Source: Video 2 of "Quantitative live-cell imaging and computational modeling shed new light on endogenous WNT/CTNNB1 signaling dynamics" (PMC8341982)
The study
The authors use CRISPR/Cas9 to fuse the green fluorescent protein SGFP2 to the endogenous beta-catenin (CTNNB1) of HAP1 cells, a near-haploid human line, so that the whole CTNNB1 pool is tagged. They measure its levels, location and mobility in living cells with and without WNT pathway activation. CTNNB1 is a transcriptional co-activator in WNT signalling and also has a structural role in adherens junctions.

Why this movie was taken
It is the WNT-treated example in a time-lapse set that also includes a vehicle (BSA) control and a GSK3 inhibitor. Purified WNT3A protein (100 ng/ml) is added at 00:00:00. Confocal imaging, 63x objective, 37°C, one image every 5 min; the printed clock (h:min:s) runs from -00:30:00 to 12:00:00. Left, green: SGFP2-CTNNB1. Middle, magenta: SiR-DNA, marking nuclei. Right, gray: transmission image of the same field. The caption gives a 20 µm scale bar at lower right.

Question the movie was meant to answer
Do the level and subcellular distribution of endogenous CTNNB1 change over time after WNT3A addition, and do all cells behave alike?

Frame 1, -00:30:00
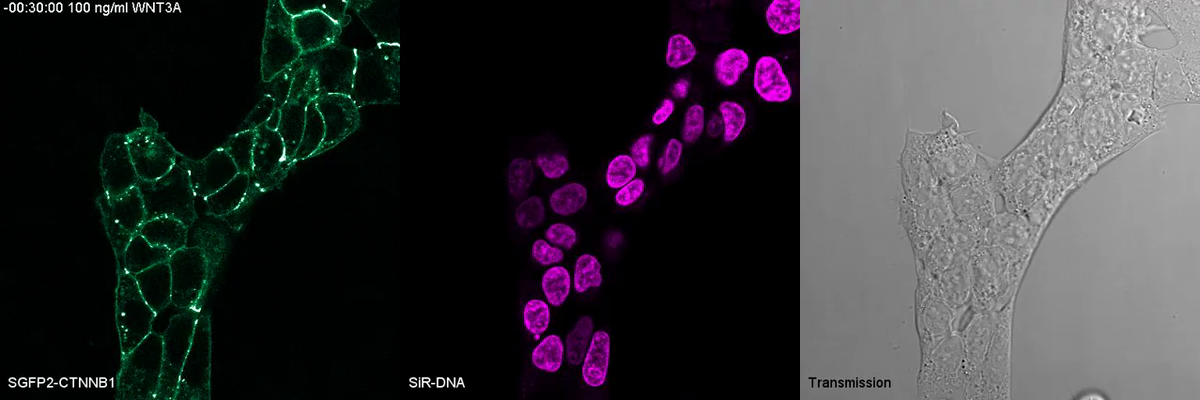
These HAP1 cells keep CTNNB1 in two pools. One is bound to cadherins at adherens junctions, where, with alpha-catenin, it couples cell contacts to actin. The other is a soluble pool that cells normally keep small: the destruction complex (AXIN, APC, CK1 and GSK3) phosphorylates CTNNB1 almost as fast as it is made, marking it for ubiquitination and proteasomal breakdown. WNT3A binding to Frizzled and LRP5/6 is known to inhibit that complex, so newly made CTNNB1 should accumulate, enter the nucleus and work with TCF/LEF. Because the tag is on the endogenous protein, SGFP2 reports both pools at native levels.

Thirty minutes before WNT3A, the cells are in the WNT-off state. SGFP2-CTNNB1 concentrates along shared borders, with brighter spots that are probably denser junctional clusters, and is weaker along the colony's free edges, as expected for a protein held by cell-cell adhesion. Cell interiors are dim, and the nuclei marked by SiR-DNA coincide with dark areas, so little free CTNNB1 has built up. The nuclei in the close-up look interphase, with smooth outlines and textured chromatin; their unequal brightness probably reflects focal depth and dye uptake. The cells form a cohesive, branching strand with open space to spread into.

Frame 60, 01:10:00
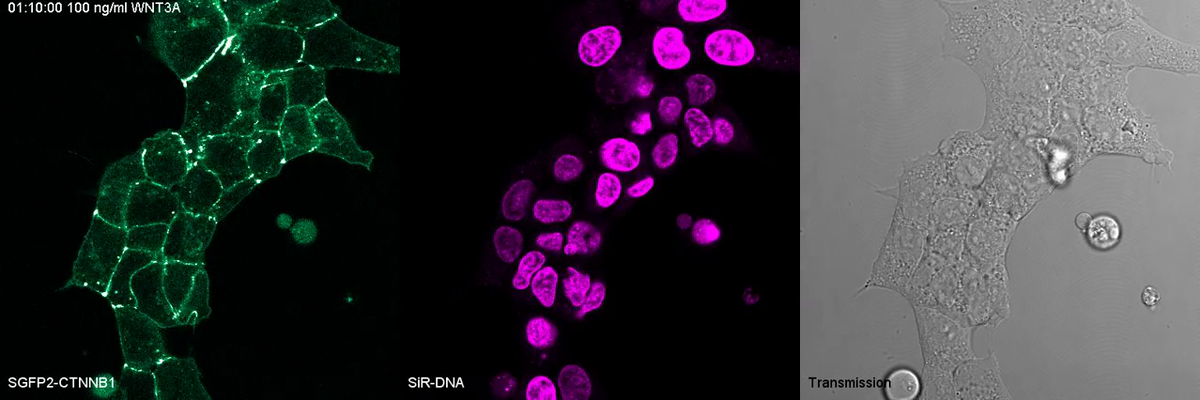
Seventy minutes into WNT3A, the soluble CTNNB1 pool is clearly growing, and it grows fastest in nuclei. Median SGFP2-CTNNB1 signal is about 2.6 times its starting level inside nuclei but only about 1.3 times in the cytoplasm beside them; the nuclear rise begins at about 00:30-00:45. That fits a partly inhibited destruction complex, because the pool can rise only as fast as new protein is made. Nuclei still look darker than cytoplasm, but their median level has gone from about 0.4 to 0.7 of it, so CTNNB1 is entering nuclei, or being held there, before any enrichment. Cells flattening into the focal plane would not easily give a gain concentrated in nuclei.

The junctional pool persists, with bright borders even as the colony spreads, closes the notch between its two arms and rearranges its cells. Adhesion is therefore being remodelled rather than lost; the movement began before WNT3A, so it need not be a response.

A cell on the concave edge probably dies: blebs appear there by 00:55 and a refractile mass rises above the layer by 01:05. Another rounded, blebbed cell with dense SiR-DNA appeared beside the colony by 00:05, probably a dying cell that drifted in. Its diffuse SGFP2 signal came too early to be read as WNT-driven accumulation.

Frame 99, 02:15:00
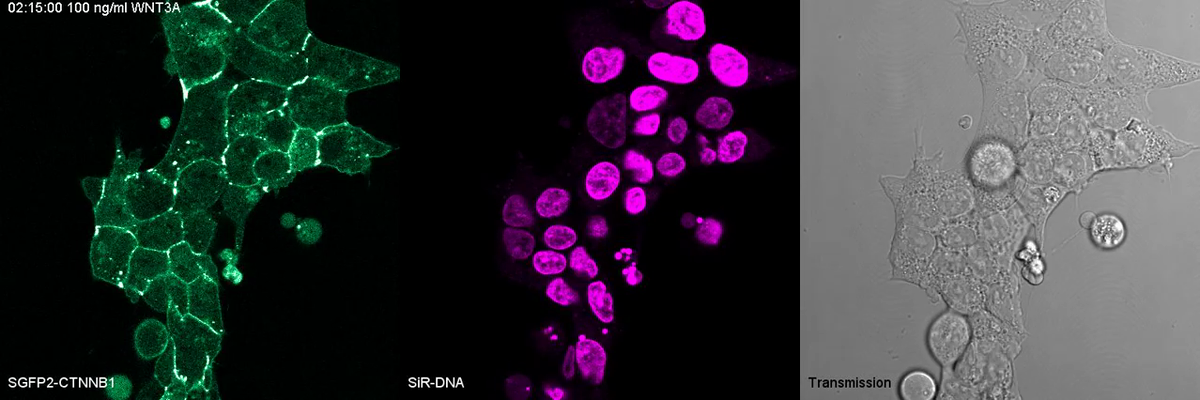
The soluble CTNNB1 pool keeps growing, and nuclei catch up with the cytoplasm: relative to before treatment, median SGFP2-CTNNB1 is now about 4.4 times higher in nuclei and 1.7 times higher in cytoplasm, so their levels are about equal. The steady climb over an hour fits synthesis outpacing reduced breakdown better than release from junctions, whose borders stay bright. The faster nuclear rise shows that distribution changes as well as amount, through more import, more retention or both. Cells still differ, from nuclei well below their cytoplasm to a few above it.

One cell at the colony's flank enters mitosis: its chromatin is thread-like and condensed by 01:50 and it has rounded up by 01:55-02:00. Its DNA then leaves the focal plane, so division itself is not seen. Another cell near the lower end also condenses its DNA and rounds up by 01:50 while staying tethered, but by 02:15 its DNA lies in several compact pieces, so a failing mitosis or early apoptosis is as likely as a normal one. The cluster moving off the concave edge, with dense, round SiR-DNA fragments, is probably apoptotic; its bright SGFP2 should not count as a WNT response.

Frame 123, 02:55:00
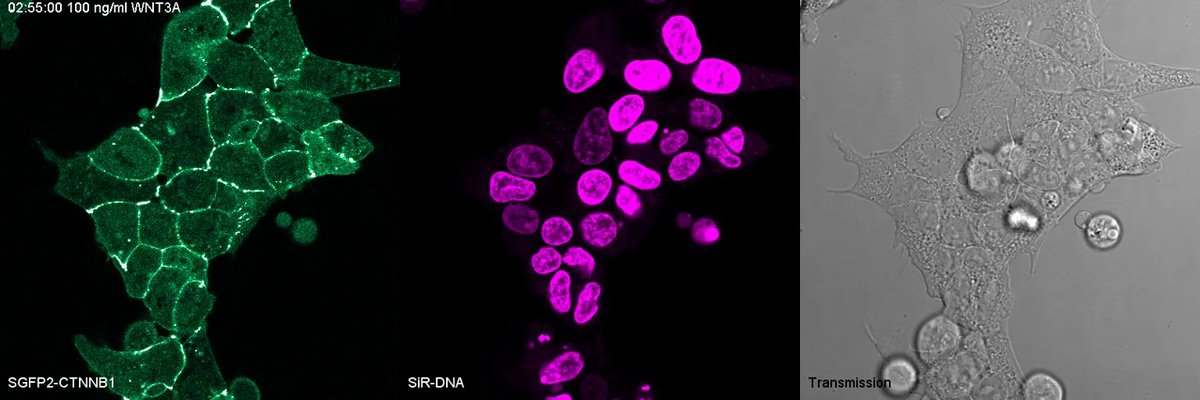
The mitotic cell on the colony's flank completes division, confirming the earlier reading: it elongates and furrows by 02:25, and two rounded daughters lie side by side by 02:35. They stay paired and have not respread by 02:55. The tethered round cell near the lower end shows no such division, so its mitotic identity is less certain.

Soluble CTNNB1 remains raised across most cells, with at most a modest further gain. More nuclei now blend into the SGFP2-CTNNB1 haze, fitting continued nuclear entry while destruction is slowed, though clear enrichment above cytoplasm is not evident. One cell near the outer tip is brighter than its neighbours, but its irregular nucleus and granular body could reflect stress rather than a stronger WNT response.

Cell borders keep bright junctional CTNNB1 as cells on the flank extend thin protrusions and spread outward. A nucleus there comes into focus over the same period, probably as its cell flattens, which could contribute to the local rise in signal.

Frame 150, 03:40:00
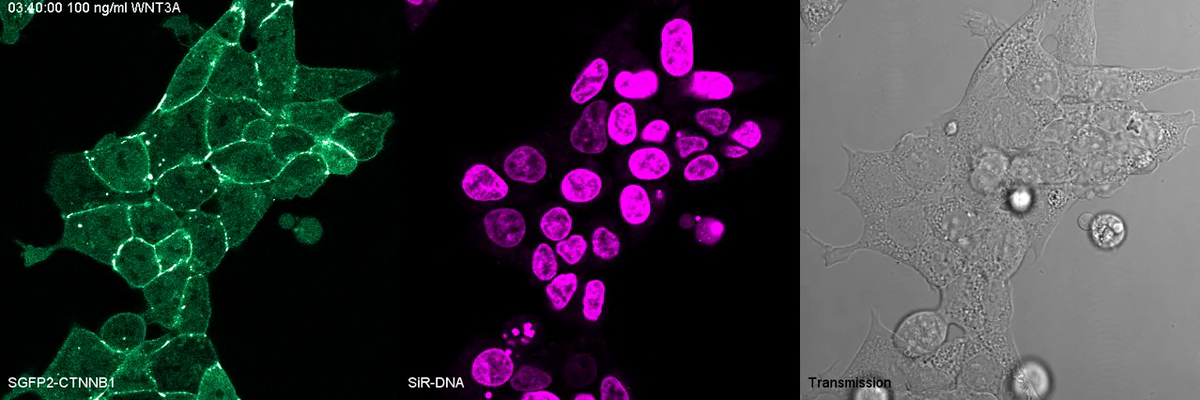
Soluble CTNNB1 appears to be nearing a slower phase of its rise: the SGFP2-CTNNB1 haze is only a little stronger and more even across the colony. That fits newly made CTNNB1 approaching a new balance with residual breakdown, though 45 minutes is too short to call a plateau. Most nuclei now differ little from the surrounding cytoplasm, supporting entry into both compartments, without clear nuclear enrichment. The brightest patch, at the outer tip, lies where cells crowd and overlap, so it need not mark a stronger response.

Junctional CTNNB1 persists while cells in the upper arm elongate and the flank sends out a broad protrusion. Bright dots lie along and just inside borders on that flank, probably junction fragments or internalised adhesion complexes as contacts remodel; similar dots were present before WNT3A, so they need not be a response.

The new daughters lose some of their rounded relief, suggesting early respreading. The tethered cell stays round without dividing, and scattered, compact DNA pieces lie within it, so it is probably failing in mitosis or entering apoptosis.

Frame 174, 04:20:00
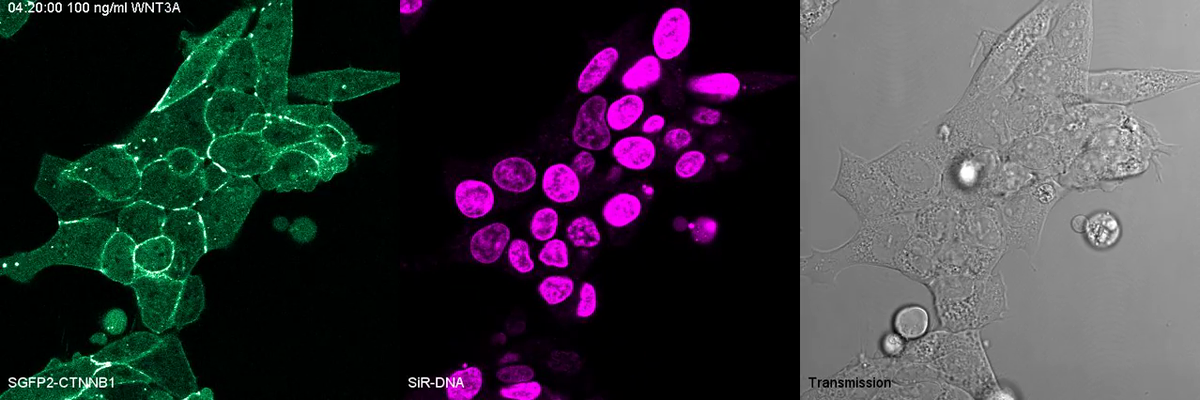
Soluble CTNNB1 seems to be holding near its raised level: the SGFP2-CTNNB1 haze in cytoplasm and nuclei changes little over 40 minutes. This strengthens the case that synthesis and residual breakdown are coming into balance, still without clear nuclear enrichment.

The tethered round cell dies, so if it did enter mitosis, it failed: by 03:50 it has shrunk into a smooth sphere with a bleb beside it, and its scattered DNA collapses into a few dense clumps. This looks like apoptosis, and its concentrated SGFP2 signal probably reflects shrinkage, not WNT response.

The daughter nuclei come into the focal plane around 04:00–04:05, and one daughter has an SGFP2-lined outline among its neighbours, fitting reintegration into the layer. A nucleus lower in the strand develops coarse, speckled chromatin, possibly early prophase.

Junctions keep remodelling: cells at the outer tip pull inward, leaving thin strands, while the opposite flank extends its protrusion.

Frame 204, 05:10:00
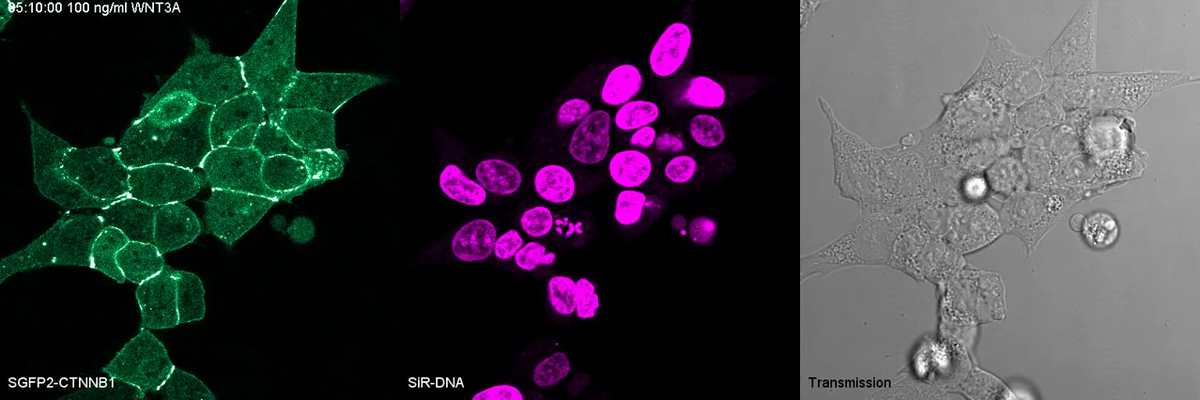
Soluble CTNNB1 holds at its raised level: cytoplasm and most nuclei keep a similar SGFP2-CTNNB1 haze, so the near-balance between synthesis and slowed destruction now extends over about 90 minutes. Nuclear enrichment is still not evident.

The cell with speckled chromatin probably enters mitosis, supporting the prophase reading. Its DNA stays coarse until 05:00, then separates into discrete, curved pieces by 05:10, fitting chromosomes freed by nuclear envelope breakdown. Apoptotic fragmentation is possible, but the cell has not obviously shrunk. At the outer tip, another cell's DNA breaks into small pieces by 04:35 and leaves focus as the cell there rounds up; mitosis and death cannot be told apart.

Junctions keep remodelling. The long cell in the upper arm retracts and heaps up, gaining an SGFP2-rich outline, while a spindly cell on the opposite side widens and closes the gap with its neighbours. Bright, continuous borders between such cells suggest that cadherin contacts are rebuilt as the cells move.

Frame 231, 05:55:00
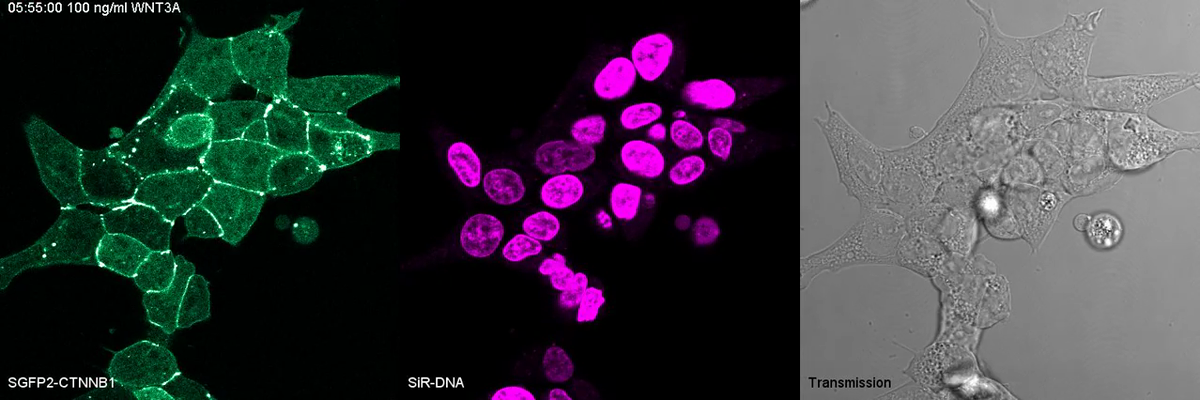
Two cells now reveal themselves as dividing. In the lower strand, the scattered chromosomes gather into a compact mass by 05:25 as the cell rounds up and line up as a plate across the cell, plain in transmission at 05:35, which rules against apoptotic fragmentation. By 05:40 two chromosome sets have moved to opposite sides of the lengthening cell, so anaphase fell between 05:35 and 05:40, and by 05:45 two small round cells have replaced it. The small condensed mass visible at 05:50-05:55 is one daughter's DNA, inside its SGFP2-outlined cell.

The outer-tip cell left undecided at 05:10 was also mitotic: it furrows by 05:25, forms two round bodies by 05:30 and respreads by 05:40, with small nuclei, probably the daughters', enlarging there by 05:55.

Soluble CTNNB1 holds at its raised level, perhaps slightly higher, so WNT3A-treated cells keep cycling with slowed destruction. Responses remain uneven: one flank nucleus is still darker than its surroundings. Junctional CTNNB1 persists, and more bright dots line the upper flank, probably clustered or internalised adhesion complexes where contacts rearrange.

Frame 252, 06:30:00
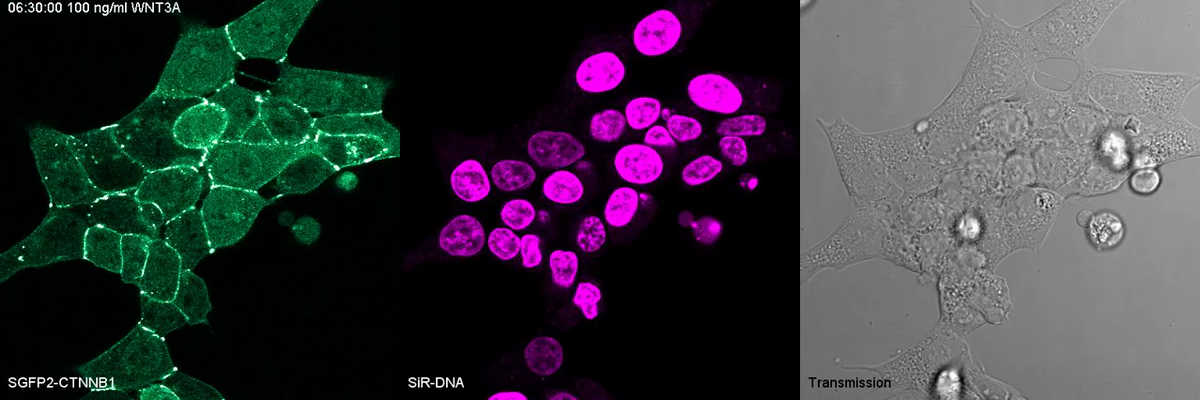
Soluble CTNNB1 holds at its raised level: cytoplasm and most nuclei keep a similar SGFP2-CTNNB1 haze, extending the near-balance between synthesis and slowed destruction. One compact oval cell in the interior, the cell that drew in from the upper arm and heaped up by 05:10, is brighter than its neighbours, but its greater thickness may contribute.

A cell at the outer tip probably dies by apoptosis. The granular cell mass there blebs strongly from about 06:10, and by 06:30 a round body with small, dense DNA pieces lies just outside the colony, while an irregular nucleus remains in the layer.

One daughter of the lower-strand division re-forms its nucleus: the condensed DNA mass seen at 05:55 expands at 06:00 and is a full-size oval with a smooth outline by 06:05–06:10, as its cell respreads. Its coarse clumps persist, as they did in the mother's nucleus for nearly an hour before division, fitting slow decondensation or a chromatin texture kept through mitosis.

Cells in the upper arm pull apart, opening a gap spanned by a thin strand. CTNNB1-rich contacts persist at its corners, so adhesion probably bears tension as contacts part. Lower in the strand, crowded nuclei separate as their cells rearrange.

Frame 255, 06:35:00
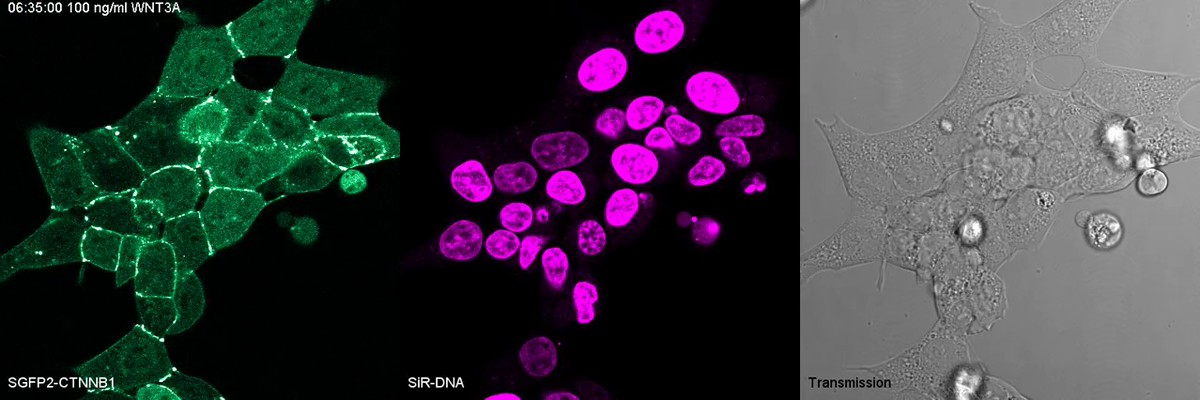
The soluble CTNNB1 pool does not visibly change over these five minutes: SGFP2-CTNNB1 stays similar in cytoplasm and most nuclei, consistent with the near-balance already described. The compact oval interior cell looks slightly smaller and dimmer as a nearby nucleus also shrinks in the focal plane, so its earlier brightness probably owed much to cell height and focus rather than a stronger WNT response.

The upper-arm cells lose the thin strand that bridged their gap, probably because this last tether broke or retracted under tension. CTNNB1-rich junctions remain at the gap's corners, so the cells are still attached there.

The daughter nucleus with coarse chromatin keeps its clumps within a smooth outline half an hour after re-forming, so its decondensation is slow or incomplete; a new prophase this soon after division is unlikely. Outside the colony, the round body beside the outer tip now shows at least two dense DNA masses, supporting apoptosis, though rotation could have exposed one of them.

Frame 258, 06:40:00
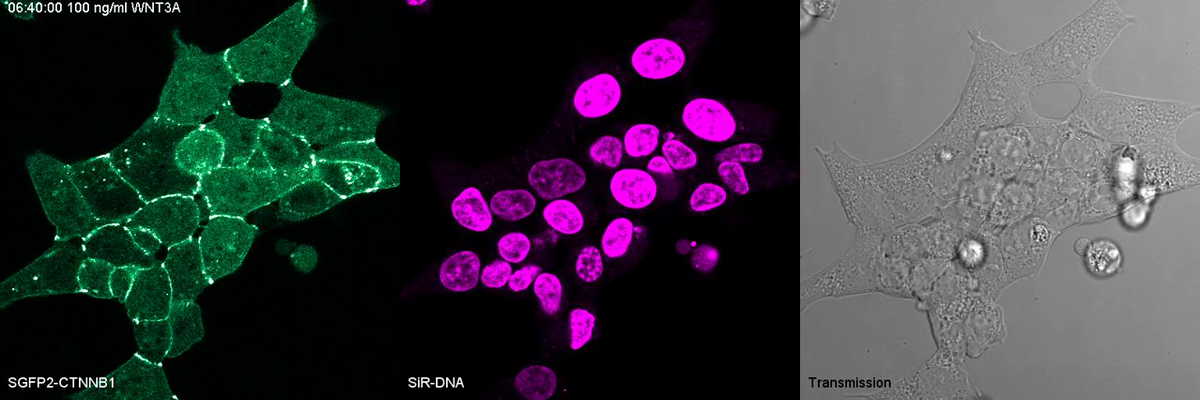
The WNT3A-treated cells stay close to their raised soluble CTNNB1 level, with SGFP2-CTNNB1 similar in cytoplasm and most nuclei. This is expected if synthesis and slowed destruction are nearly balanced. The whole field shifts together in this frame, so most of the apparent nuclear movement is stage drift, not migration.

The compact oval cell remains brighter than its neighbours and looks rounder, so its slight dimming at 06:35 was not a trend. Its thickness or a stronger response could still explain the excess.

The daughter nucleus with coarse chromatin keeps its clumps in a bounded oval. It has neither smoothed nor released separate chromosomes, as expected if it is still decondensing after division.

The probable apoptotic body beside the outer tip loses its SGFP2 and DNA signal but persists in transmission, closer to the colony, so it has probably left the focal plane. In the upper arm, junctional CTNNB1 still holds the corners of the gap, which stays open without a new bridging strand.

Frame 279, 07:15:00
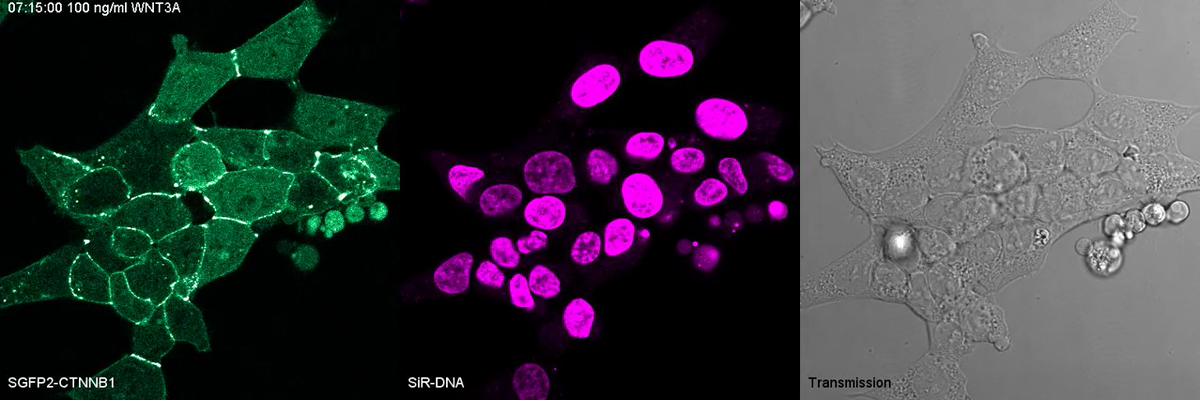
The outer-tip cell mass completes its breakdown into apoptotic bodies. The clustered blebs spread out along the colony edge after 06:50 and form a row of small, smooth spheres by 07:15. Several contain SiR-DNA and SGFP2-CTNNB1, supporting the apoptotic reading; their bright SGFP2 probably reflects shrinkage and entry into focus, not WNT signalling.

Living cells hold their soluble CTNNB1 level, with a similar haze in cytoplasm and most nuclei. The compact oval cell stays brighter, while a broad cell on the upper flank stays dim, perhaps because it is thin, so unevenness persists.

The upper-arm cells keep pulling apart and their gap widens, yet a bright CTNNB1 junction still joins the two uppermost cells. On the flank, a nucleus folds and elongates until 07:05, then becomes wedge-shaped, probably under forces from cell rearrangement.

The daughter nucleus with coarse chromatin remains intact more than an hour after re-forming, so its clumped state is stable rather than a step toward another division.

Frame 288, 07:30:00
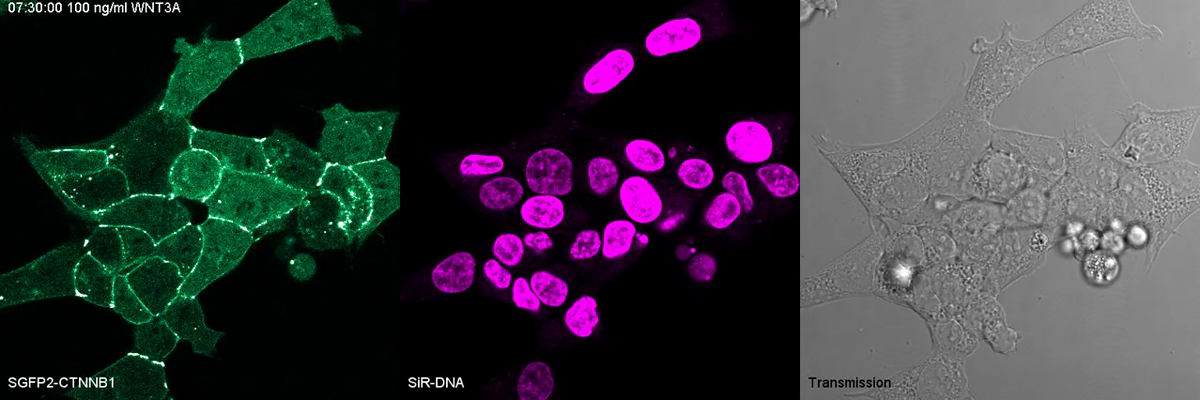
The upper arm breaks its last bridge to the outer flank. The cell at the flank end stays linked by a thin process until 07:25, then by 07:30 draws in against the outer-tip cells, leaving the gap open to the medium. Its outline becomes compact and its nucleus rounder, as expected if the process had been pulling on the cell. The two uppermost cells keep their CTNNB1-rich junction while their nuclei lengthen along the arm, so this contact probably bears the remaining tension.

At the outer tip, cells gather curved, dotted CTNNB1 bands where they overlap and extend fine spikes outward, fitting junctions being rebuilt during spreading. The wedge-shaped flank nucleus becomes a creased, elongated oval as bright borders sharpen around it, and the small opening within the colony narrows.

Soluble CTNNB1 remains raised without a further clear rise or nuclear enrichment. The apoptotic bodies lose signal mainly by regrouping out of focus. The daughter nucleus keeps its coarse chromatin and remains intact.

